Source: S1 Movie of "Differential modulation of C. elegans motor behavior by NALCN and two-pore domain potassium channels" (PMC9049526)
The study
The authors use mutants of the nematode Caenorhabditis elegans to ask how two kinds of leak channel, two-pore domain potassium channels (TWK proteins) and the sodium leak channel NALCN, bear on body posture and crawling.

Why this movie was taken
It is the wild-type (N2) reference for the forward-locomotion test, to be compared with films of twk mutants. In this test a young adult on an NGM agar plate with a thin bacterial lawn is touched gently on the tail with a worm pick, and body bends are counted for 30 or 60 s. Whether the touch itself is within the clip is not stated. The view is a single panel in transmitted light, with no fluorescent marker; colours carry no molecular information. Lines on the background may be tracks in the lawn (not stated). There is no printed clock or scale bar; frame interval, playback speed and magnification are not given. The file has 114 frames, about 106 distinct.

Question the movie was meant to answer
How does a wild-type animal move, and what shape does its body take, in the forward-locomotion test?

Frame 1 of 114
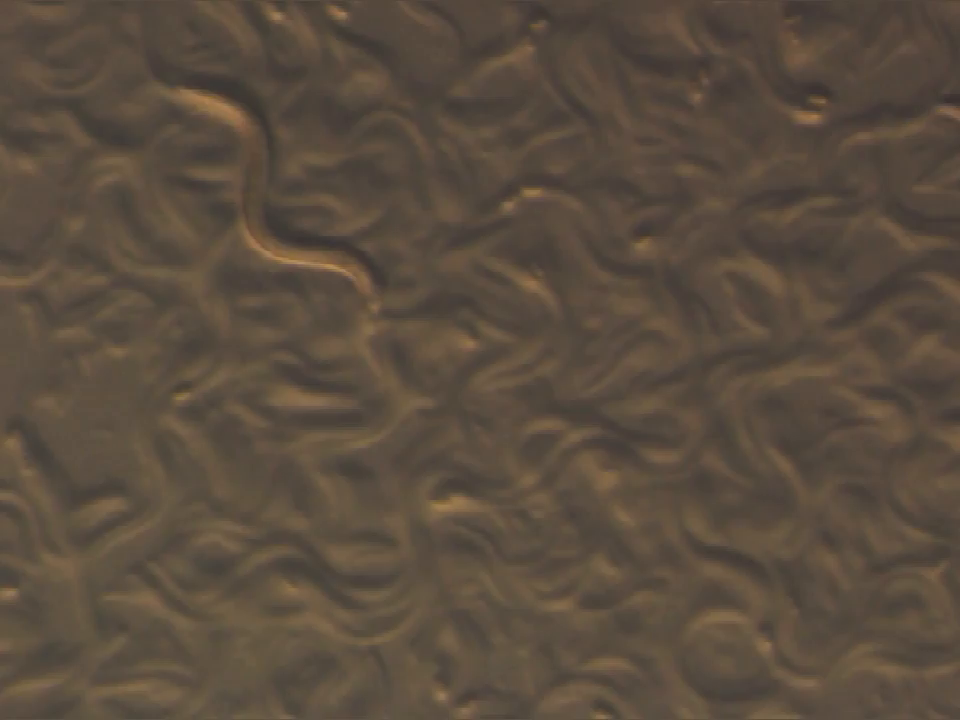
The system is a young adult wild-type *C. elegans* crawling circuit: motor neurons, body-wall muscle and an elastic, pressurised body lying on its side on agar. From other work, cholinergic motor neurons contract muscle on one side while GABAergic neurons relax the opposite side, making a dorsoventral bend. In forward crawling, B-type motor neurons, helped by AVB interneurons and by sensing of neighbouring bends, pass each bend from head to tail, and the agar's grip turns that wave into thrust. Gentle tail touch normally activates PLM neurons and promotes forward movement. Sodium leak through NALCN depolarises neurons and potassium leak through TWK channels opposes it, so their balance could set both posture and drive; this animal supplies the wild-type reference.

Here the body holds a smooth, shallow S of about three alternating bends, with neither a tight coil nor a straight, limp stretch. Opposite sides are therefore probably shortened in alternation along the body, as expected for a crawling wave. The sinuous grooves across the lawn, similar in width to the worm, are probably tracks from earlier crawling. One still frame cannot show whether the wave is travelling, and I cannot yet tell head from tail with confidence; no pick is visible.

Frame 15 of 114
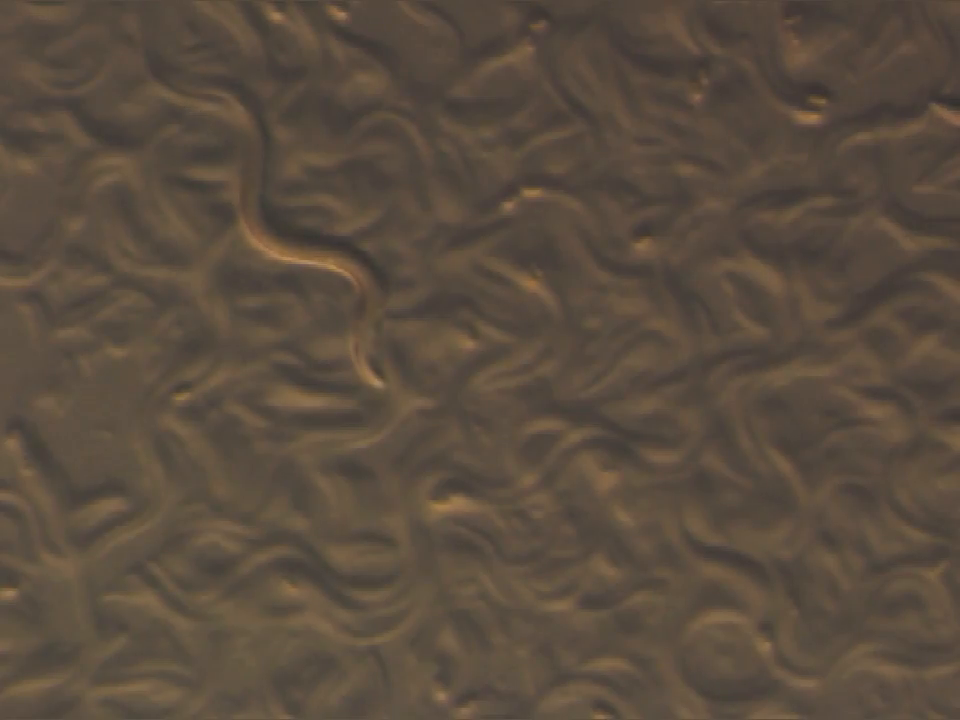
The worm is crawling by sending its bends backward along the body, so each segment follows the path of the one ahead. The leading end advances by about a sixth of a body length while the opposite end slides up the same groove by a similar amount and leaves it empty. The two mid-body bends stay almost fixed on the agar as the body threads through them, showing little sideways slip and good conversion of the wave into thrust. The first five frames are copies of one image, so all of this progress falls in frames 6–15, and the clip does not show the worm starting from rest.

This resolves the earlier uncertainty: the wave is travelling, and the leading end is probably the head, given the forward test and the thin, tail-like taper of the trailing end. The leading tip extends to one side and then hooks the other way, starting a new bend. Head motor neurons and muscle probably set that bend, with B-type neurons relaying it backward. No reversal occurs, consistent with forward drive dominating; muscle and neuronal activity themselves are not seen.

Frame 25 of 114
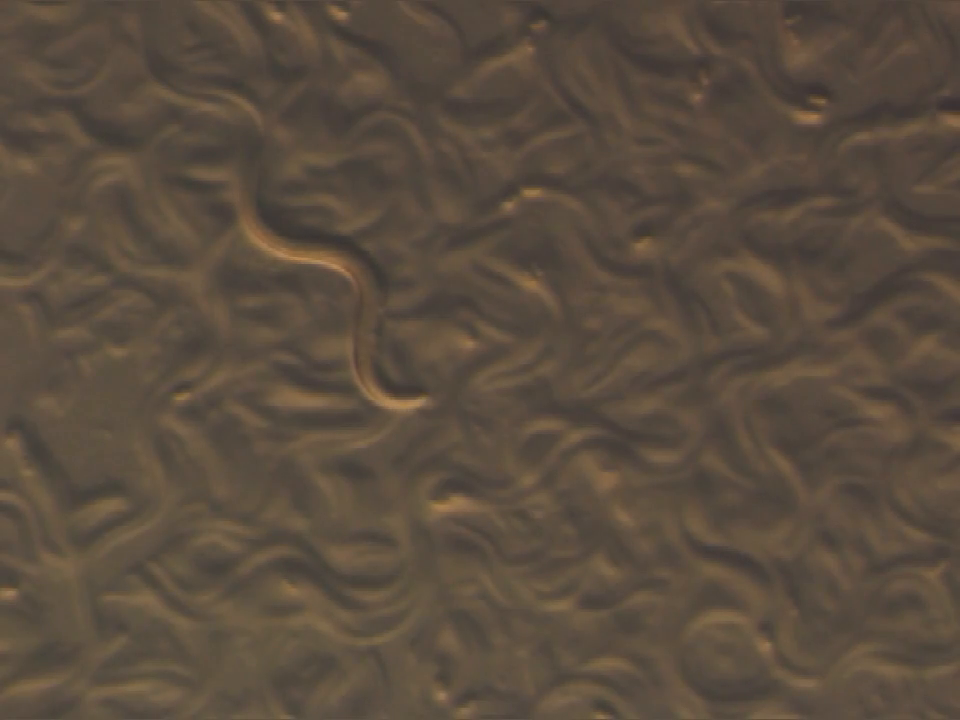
The worm adds a new bend at its head and keeps crawling without a pause or reversal. The hook begun earlier deepens steadily into a full turn, curving the opposite way from the bend just behind it, while the tip advances about a seventh of a body length. Muscle on the inner side of this turn is probably contracting while the opposite side relaxes; which side is ventral cannot be told here.

The body threads through the two older bends, which stay fixed on the agar and so now lie closer to the tail. The tail straightens out of its last bend and vacates its groove, moving as far as the head does. Matching movement at both ends shows that the body follows one path with little slip. That is what an undamped wave would give, and B-type neurons are the probable relay, but their activity and excitability are not seen.

The head also turns onto a groove already in the lawn, so that groove may have guided the turn, along with the head's own rhythm.

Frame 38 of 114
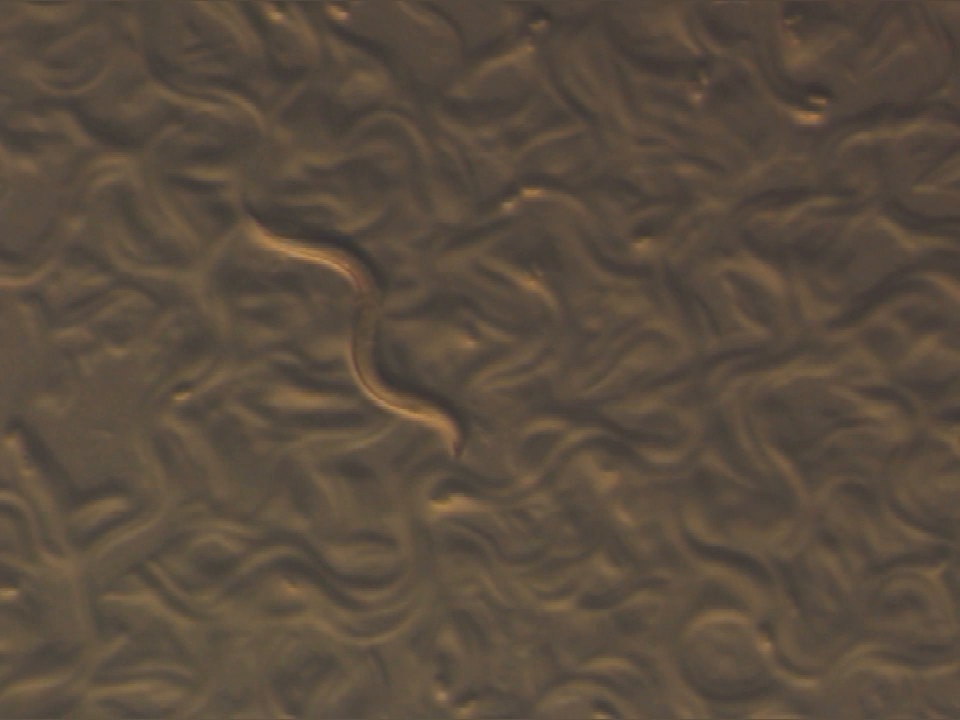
The worm's head switches its bending direction, starting the next half-cycle of the crawling wave. The turn toward one side stops deepening almost at once, the tip straightens, and by about frame 28 it begins to curl steadily to the opposite side, so the muscle side that is contracting at the head has probably swapped. In other work, SMD head motor neurons facilitate head bending (PMC4854516), and a model in which sensed curvature triggers the switch once it passes a threshold fits measured head bending (PMC8560089). Both are plausible here, but not visible.

The previous turn is not erased. It stays in place on the agar while the head advances about a sixth of a body length, becoming a bend behind the head, as expected if B-type neurons relay it backward. The tail follows by a similar distance, leaving its last bend behind, so slip remains small.

The head turns away just after running onto the groove, so that groove did not dictate its path for long. One switch cannot yet show whether the alternation is regular, or separate the head's own rhythm from guidance by the lawn.

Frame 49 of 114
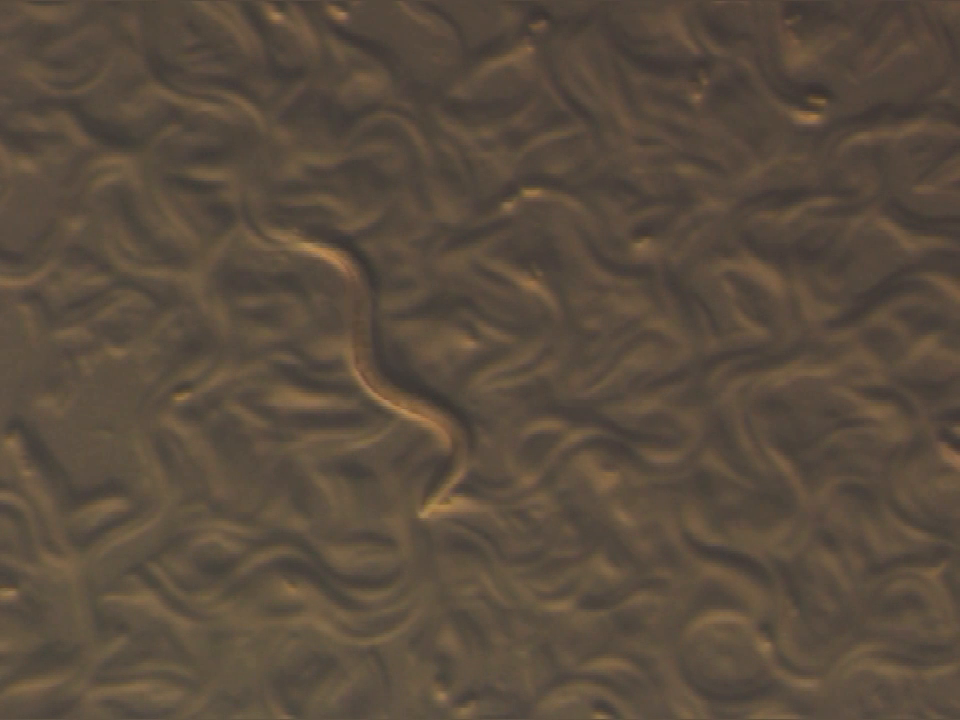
The worm carries the head bend begun in the last note through to a full body bend, then starts to unwind it at the tip. The tip first hooks more tightly toward the same side, then straightens and pushes forward, leaving the front of the body nearly straight ahead of the new bend. Head muscle on the inner side is therefore probably relaxing as the contraction passes to the segments behind, the point in the cycle where the opposite side would next take over. That opposite curl is not yet visible. The tip also meets a ridge in the lawn here, so contact may have helped to straighten it.

The new bend stays close to where the head made it, and the two older bends hold their places as the body slides through. The head advances about a fifth of a body length, and the tail slides along its groove by the same amount. Posture returns to about three alternating bends, so forward drive continues without coiling, pausing or reversing.

The tapered end of what is probably a second worm enters at the edge of the field from about frame 39, well away from this animal.

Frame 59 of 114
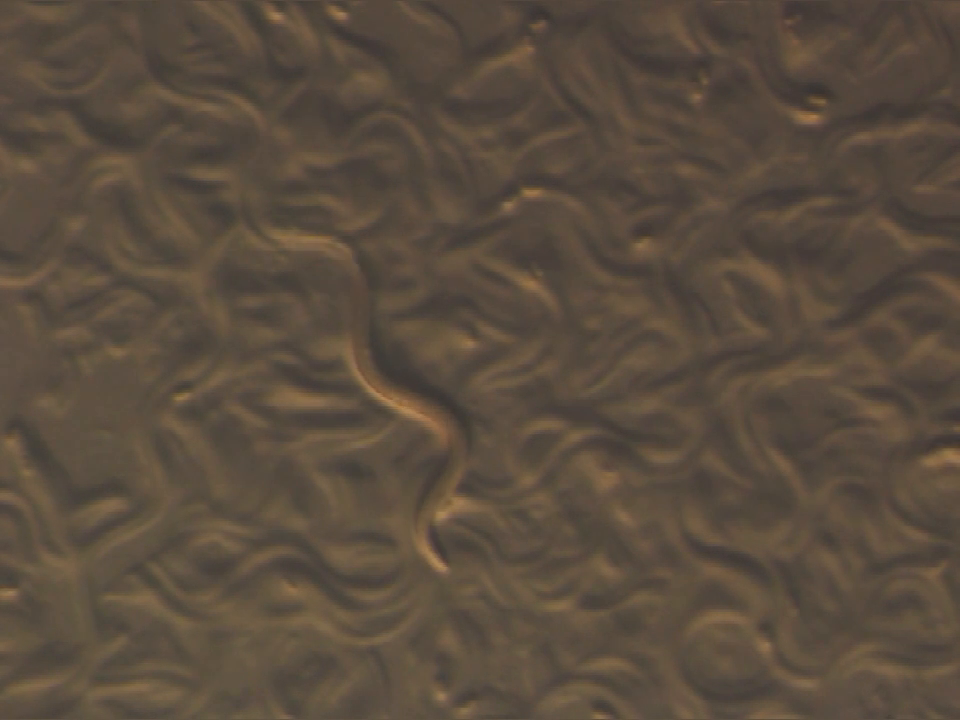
The worm's head completes the switch that was only starting in the last note: it curls to the opposite side, so the contracting side of head muscle has probably swapped again. The tip first slides on past the ridge, bends to the new side by about frame 53, and deepens its hook steadily from there. Contact with the ridge may have shaped the timing, but the turn continues beyond it, which favours a switch generated by the head circuit or triggered by sensed curvature. The last comparable switch came roughly 25 frames earlier, a first rough estimate of the half-cycle, though its duration in seconds is unknown.

The bend made before this one stays put on the agar and now lies behind the head, as a relayed wave predicts. The head gains about a sixth of a body length. At the rear, the thin tail is drawn into the oldest bend and still follows its groove, so traction holds with little slip. No reversal or coiling appears.

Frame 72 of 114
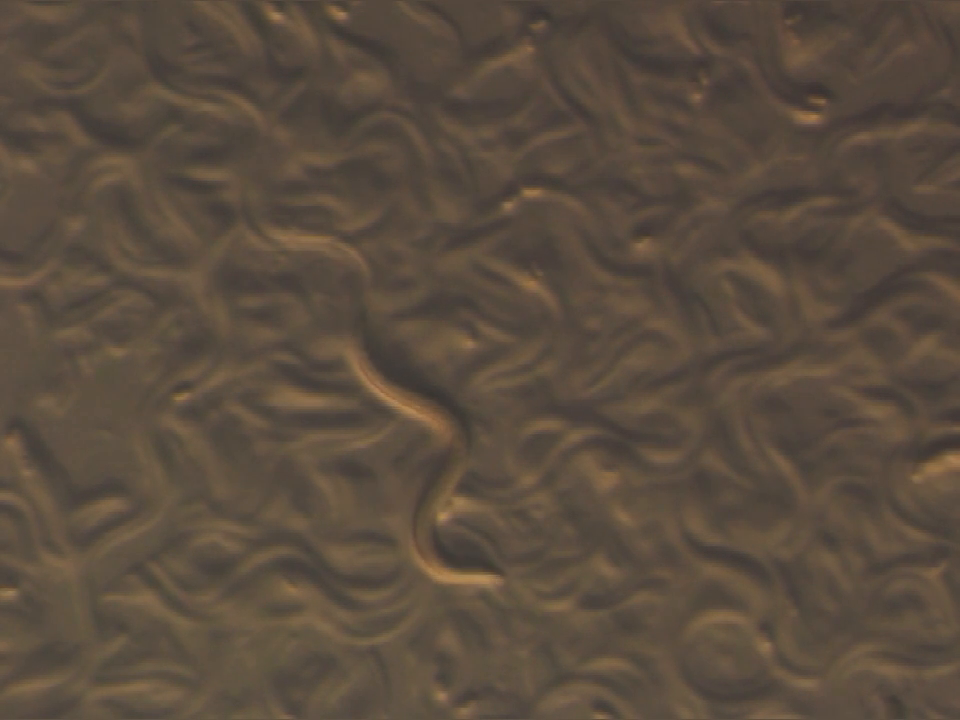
The worm's head carries its new bend to full depth and then starts to let it go at the tip, so the contraction that set this bend is probably passing to the body-wall muscle behind. The tip keeps gaining ground as the head swings round into the deepest turn currently on the body; its apparent slowness early on comes mainly from repeated frames rather than weaker drive. By the end the tip has straightened, much as it did near frame 49. That recurrence, about 23 frames later, agrees with the earlier rough half-cycle estimate and favours an internal rhythm, with or without curvature feedback. No comparable ridge is evident at the tip now, although the earlier ridge lies against the inside of this turn and could still help to shape it. The opposite curl has not yet appeared.

The middle of the body slides through bends that stay fixed on the agar. The tail appears to have left its oldest sharp bend, leaving that groove standing empty, so one bend is lost at the rear as one is completed at the front. Three alternating bends persist, with no coiling, pause or reversal: deep head bending stays within a normal crawling posture.

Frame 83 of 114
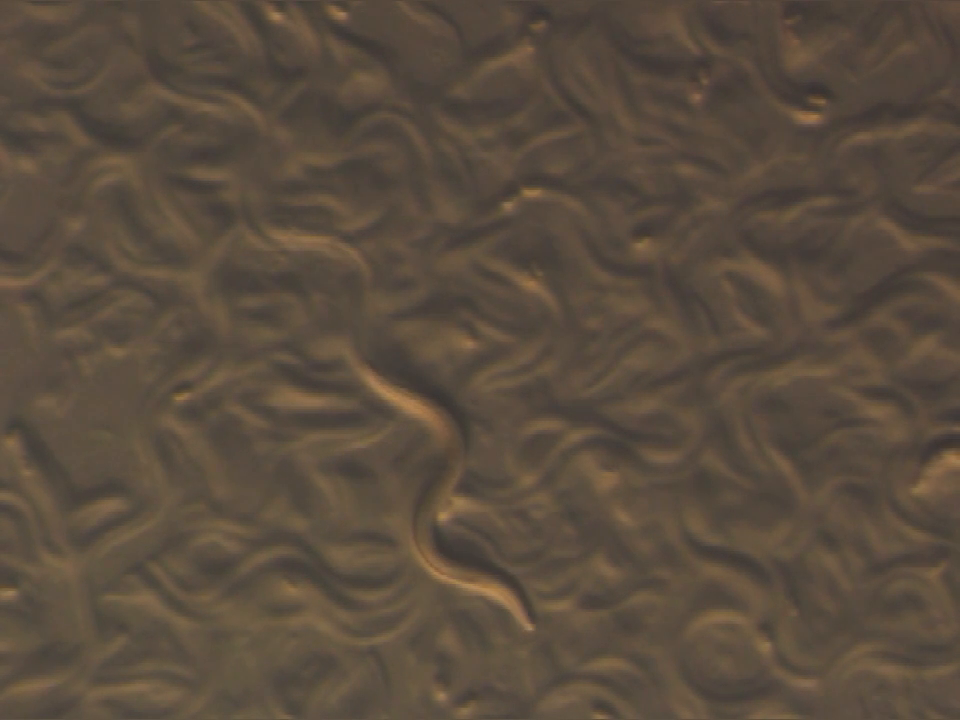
The worm's head makes the next switch: the tip bends away from the deep turn behind it, so the contracting side of head muscle has probably swapped again. A small hook appears at the tip first and partly eases as the head pushes forward; a broader, smoother curve then builds to the same side. The early hook may be a nose movement superimposed on the slower crawling bend, though it is too small to be sure. This switch follows the previous one by roughly 20 to 25 frames, giving a full cycle of very roughly 45 frames. It comes without an obvious obstacle at the tip, again favouring an internally timed or curvature-triggered rhythm.

The deep turn remains in place behind the head, opening slightly at its front edge as the tip gains about a seventh of a body length. The tail narrows the gap by following its groove, though its thin tip is hard to trace. Forward drive and alternating posture continue, without reversal or coiling.

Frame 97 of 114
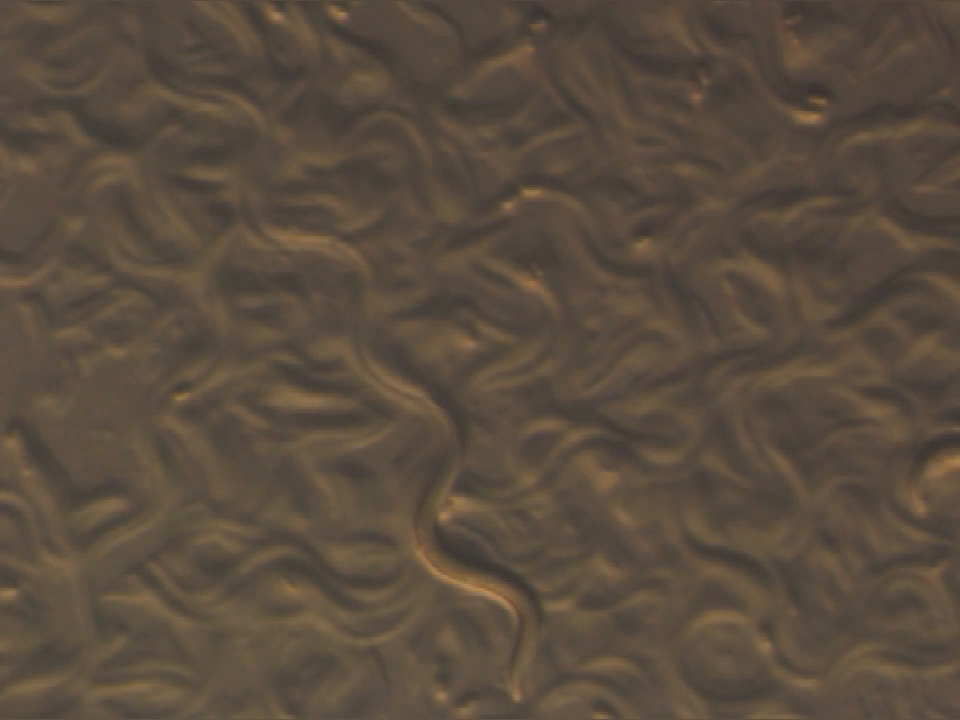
The worm's head carries its latest switch through to a full body bend, releases it, and then begins to turn the other way at the very tip. The tip pushes forward while curling steadily, hooks most sharply around frames 90–93, then straightens and extends ahead of the new bend. By frame 95 the nose already points to the opposite side, although the front of the body behind it has not yet curved that way. Head muscle on the inner side is therefore probably relaxing while B-type neurons pass the contraction to the segments behind, and the opposite side is beginning to take over. A small nose hook also came before the broader bend in the previous switch, so the nose may regularly lead. This unwinding follows those near frames 49 and 72 at roughly 23-frame spacing, which strengthens the estimate of about 45 frames per full cycle and shows a regular rhythm; the neuronal drive behind it is not seen.

The head gains about a fifth of a body length, while the two older bends stay in place on the agar. The rear of the body slides into the older of them and leaves an empty groove behind, although the thin tail tip remains hard to trace. As a new bend forms in front, an old one is thus being used up behind, keeping the wild-type S shape without coiling or reversal.

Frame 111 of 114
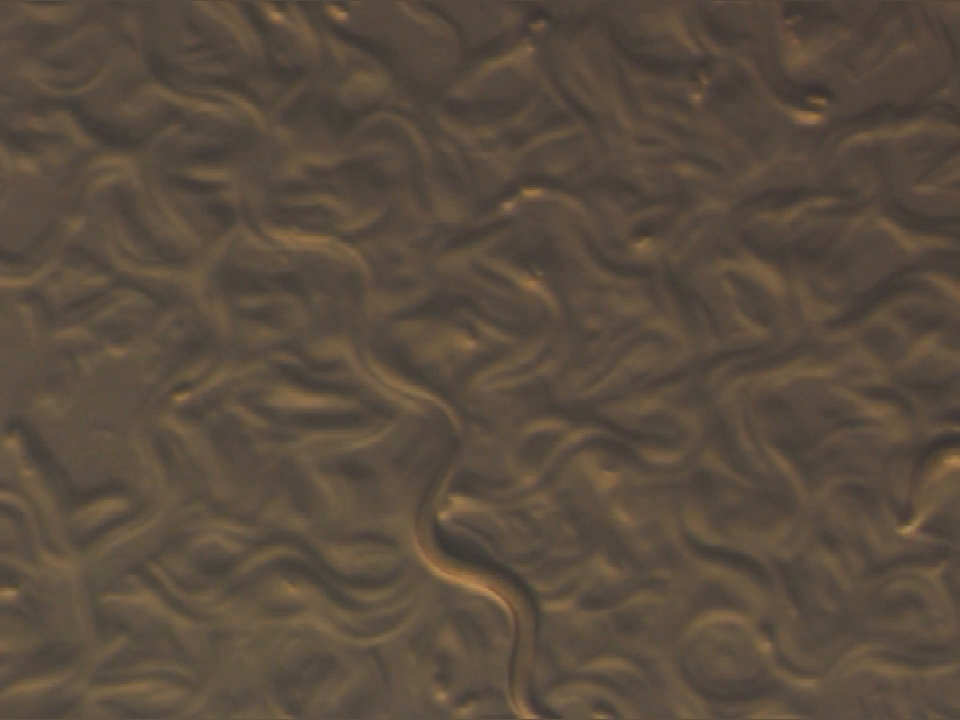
The worm keeps crawling forward, and the opposite curl that began at its nose by frame 95 spreads into a bend of the front of the body. The tip pushes on and turns further to that side until it leaves the field at about frame 103; the front of the body behind it then curves the same way, so the contracting side of head muscle has probably swapped again. Counted from the nose, this switch comes about 21 frames after the previous one, in line with the earlier spacing, but its full depth and the head's advance can no longer be followed.

The two bends behind stay in place on the agar while the body threads through them. The narrowing tail slides further along the groove and leaves more of it empty behind, so thrust continues with little slip even though the head is hidden. B-type neurons are probably still relaying the wave backward; no reversal, pause or coiling is visible.

The tapered end that came in at the field edge earlier now bends while moving little further in. It is probably a second worm moving on its own rhythm, with no contact between the two.

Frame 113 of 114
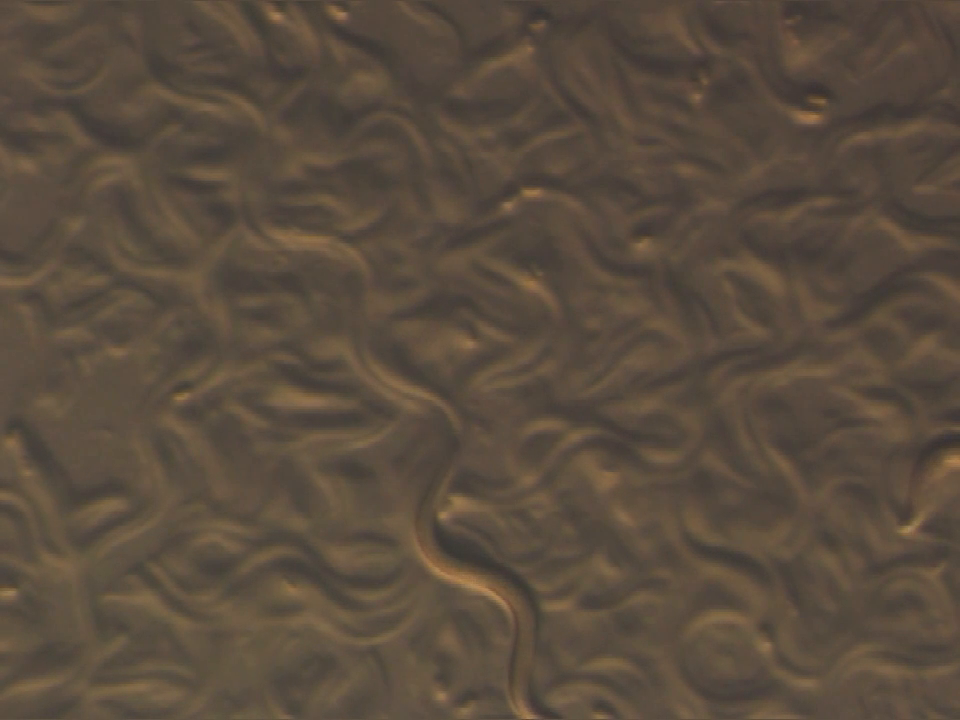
The worm shows no progress over these last frames: the bends, the tail in its groove and the body leaving the field all keep the same position and shape. The second animal's tapered end is equally unchanged, and so is the fine texture of the empty lawn, which does vary between genuinely new frames. The last new image is frame 110, so this stillness is duplicated images rather than a pause in crawling, and it says nothing about a drop in forward drive.

The crawling evidence therefore rests on the earlier frames: alternating head bends, body segments following one path with little slip, and no reversal or coiling. That fits what is expected of a balanced wild-type motor circuit, although neither excitability nor leak-channel activity was measured. Repeats also run through the moving part in a regular pattern, about three new images in every five frames, so they shift the estimated cycle of about 45 frames by only a frame or two. It still cannot be converted to seconds.

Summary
Wild-type *C. elegans* crawls by alternately shortening dorsal and ventral body-wall muscle. From other work, head circuits start each bend, B-type motor neurons relay it tailward (PMC8560089), and agar grip turns the wave into thrust. Here the worm starts as a shallow S (frame 1), and by frame 15 the wave is clearly travelling backward. Its nose turns to the opposite side at about frames 28, 53, 74 and 95. These switches are roughly 21–25 frames apart, so a full cycle takes about 45 frames. Each new bend stays almost fixed on the agar while the body threads through it and the tail leaves an empty groove. Head and tail move at matching rates. Between frames 1 and 97 the head travels about 1.3 body lengths along its track, with no reversal, coil or clear pause. The head leaves the field at about 103. A second worm's tapered end shows at the field edge from about frame 39. The stillness in frames 1–5 and 110–114 is repeated images. Times in seconds are unknown, and neuronal and leak-channel activity are not seen.

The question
The movie answers the question clearly for shape and manner of movement, but only partly for rate. The wild-type animal moves forward steadily, holds about three smooth, alternating bends that each turn the body axis by roughly 70–100° once formed, and slides through its own track with little slip. Frames 1, 38, 59 and 97 show the posture. Frames 15–59 show new bends at the head becoming body bends, and 72–97 show the pattern repeating. Without a clock, bends per second cannot be given; the repeats within the moving part are regular, so they blur the frame count of the cycle only slightly. No touch is visible, so the movement cannot be tied to the stimulus. One wild-type animal also cannot show what leak channels do; that needs the mutant films.

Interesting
1. The worm's course gradually turns toward one side, by roughly 15–20° over two cycles. The deepest bend, near frame 72, turns the other way, so it does not cause this drift. The drift could reflect a dorsoventral bias in muscle drive, or just groove geometry. Confidence is moderate for the turn and low for the cause. Comparing curvature on both sides in many worms, with the vulva marking ventral, would test it.

2. The head enters existing grooves (around frame 25) and bends around a ridge (49–59), which then lies inside the deepest turn, yet later switches without an obvious obstacle. Touch or mechanical guidance may adjust an internally timed rhythm. Confidence is low to moderate. Filming on smooth and patterned agar, with wild-type and touch-defective *mec-4* worms, would help separate the two.

3. A small hook of the nose precedes the broader bend at frames 74–76, and again at 95–97. The nose may lead each switch, or make fast movements superimposed on the crawling rhythm. Confidence is low at this resolution. High-magnification, fast imaging of head curvature, with RMD or SMD neurons silenced, would test it.

